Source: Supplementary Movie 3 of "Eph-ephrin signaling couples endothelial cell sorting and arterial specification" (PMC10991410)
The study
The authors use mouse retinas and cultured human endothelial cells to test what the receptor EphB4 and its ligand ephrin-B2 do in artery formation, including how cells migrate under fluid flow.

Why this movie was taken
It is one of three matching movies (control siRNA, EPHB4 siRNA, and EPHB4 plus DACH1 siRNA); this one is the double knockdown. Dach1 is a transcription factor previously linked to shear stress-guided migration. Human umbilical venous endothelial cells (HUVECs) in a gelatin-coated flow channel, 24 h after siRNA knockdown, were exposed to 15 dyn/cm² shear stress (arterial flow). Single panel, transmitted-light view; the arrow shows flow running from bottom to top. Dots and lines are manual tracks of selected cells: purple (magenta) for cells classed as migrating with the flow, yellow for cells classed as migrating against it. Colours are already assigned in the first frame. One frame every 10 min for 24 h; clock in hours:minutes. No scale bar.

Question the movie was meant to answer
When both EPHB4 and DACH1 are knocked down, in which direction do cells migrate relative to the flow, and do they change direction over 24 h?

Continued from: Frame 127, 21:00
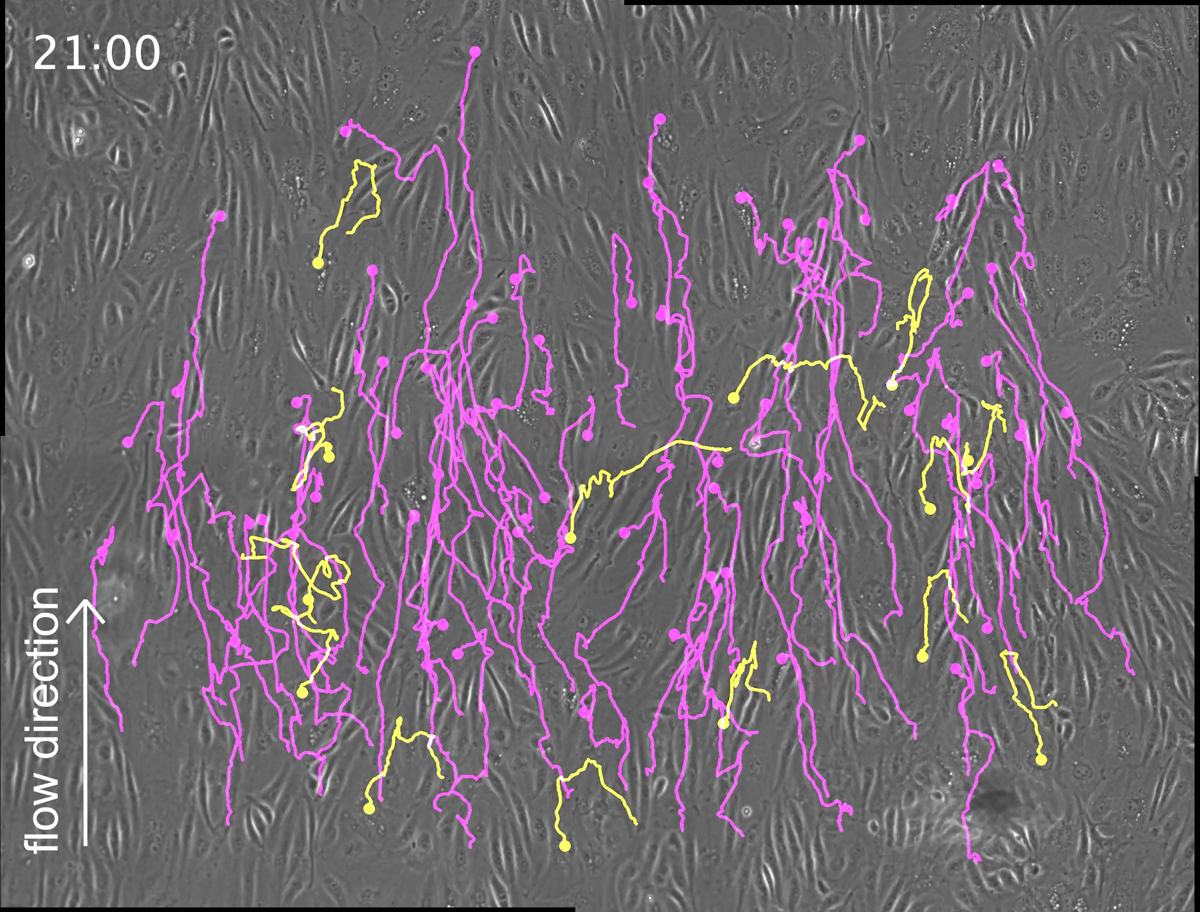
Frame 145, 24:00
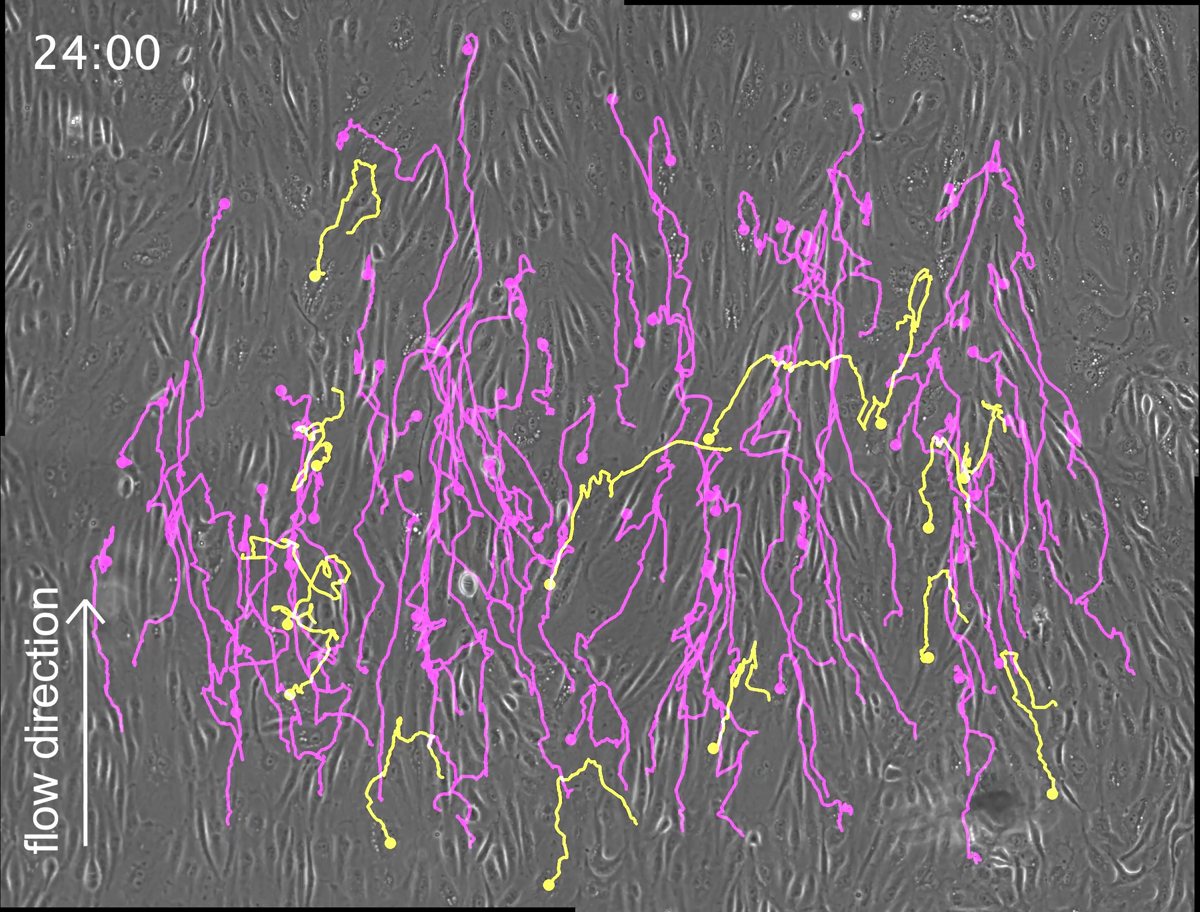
The balance has tipped: for the first time more tracked cells move upstream than downstream. About 12 of the 14 yellow cells shift upstream, eight of them clearly, and all 14 now lie upstream of their starting points. Their paths are fairly direct, suggesting that upstream fronts, once so changeable, now persist.

Magenta cells join in. About 27 of 66 back up, against about 16 that still gain ground, among them one well-downstream cell making a long, straight advance; the rest barely move. Even the leading cell, which had advanced almost without interruption, stops around 22:00 and hooks back by 23:00. The untracked cells between them also drift upstream on average, so this is a field-wide turn, although neighbours still switch one by one. Nearly all cells now lie close to the flow axis, the best alignment of the experiment, so they probably swap front and rear along an existing axis; the cause remains open.

Over 24 h, all tracked magenta double-knockdown cells finish downstream of their starts, while the yellow minority reverses lastingly and many others begin to turn late. Control cells under the same flow also lose most of their downstream movement late, so that slowing alone does not require either knockdown.

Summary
Endothelial cells convert shear stress into cytoskeletal polarity, then crawl by protruding at one end and renewing adhesions there. At 00:00 these double-knockdown HUVECs form an incomplete layer with no common axis. By 03:00 nearly all tracked cells move with flow, including most later classed as against-flow, and many have become spindle-shaped. By 06:00 the large gaps have largely filled and local groups lie roughly along the flow. Most magenta cells keep a steady downstream pace until about 15:00, often on long, straight paths. The 14 yellow cells slow by 09:00, and about nine crawl upstream by 12:00. Some turn back by 15:00, but upstream movement recovers by 18:00 and persists to 24:00. Magenta cells slow from about 15:00, make almost no net progress from 18:00 to 21:00, and by 21:00 to 24:00 more of them move upstream (27) than downstream (16). Alignment with flow keeps rising throughout. Crawling upstream against continuous shear must be active. The uneven timing suggests cell-by-cell polarity decisions, probably tuned by contacts or crowding.

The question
Most tracked double-knockdown cells migrate with flow: 66 finish downstream of their starts and 14 upstream. They do change direction. At 06:00, 12 of the 14 yellow cells lie downstream of their starts, yet by 24:00 all lie upstream, and many magenta cells turn late without cancelling their downstream gain. Classes apparently reflect final displacement, so yellow cells ending upstream is not independent evidence, but untracked cells in the same field show the same sequence: downstream, then stalling, then a net upstream drift in the last three hours. In the matching movies, against-flow cells make up 15 of 79 tracked cells in control and 36 of 78 with EPHB4 knockdown alone, against 14 of 80 here. EPHB4 loss therefore goes with more upstream migration, and adding DACH1 knockdown brings the split back near control, as if DACH1 were needed for the excess. This rests on one movie per condition and selected cells, and knockdown efficiency is not visible.

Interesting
1. Nearly all cells first move downstream, and the field turns upstream many hours later. Across the three movies the turn comes at different times: by 18:00 to 21:00 with EPHB4 knockdown, after 21:00 here, while control cells only slow to near zero by 24:00. EPHB4 may delay a slow switch to upstream polarity rather than set direction from the start, although cell density could also time it. The sequence is clear, its cause uncertain. Test: repeat at matched densities with no-flow controls and longer recordings.

2. Cells reverse while alignment with flow is still improving, so alignment and choice of front seem separable. Fairly sure, although fronts are not labelled. Test: image Golgi position and a Rac activity reporter through turns.

3. Reversals take different paths: some magenta cells make tight hairpins, whereas two yellow cells travel far sideways before heading upstream. This could mean front–rear swapping versus gradual rotation of polarity, or simply deflection by neighbours. The paths are clear, but there are too few cells to define two mechanisms. Test: measure turning angle and neighbour contact for every cell, then repeat with isolated cells and mixed labelled control and knockdown cells.

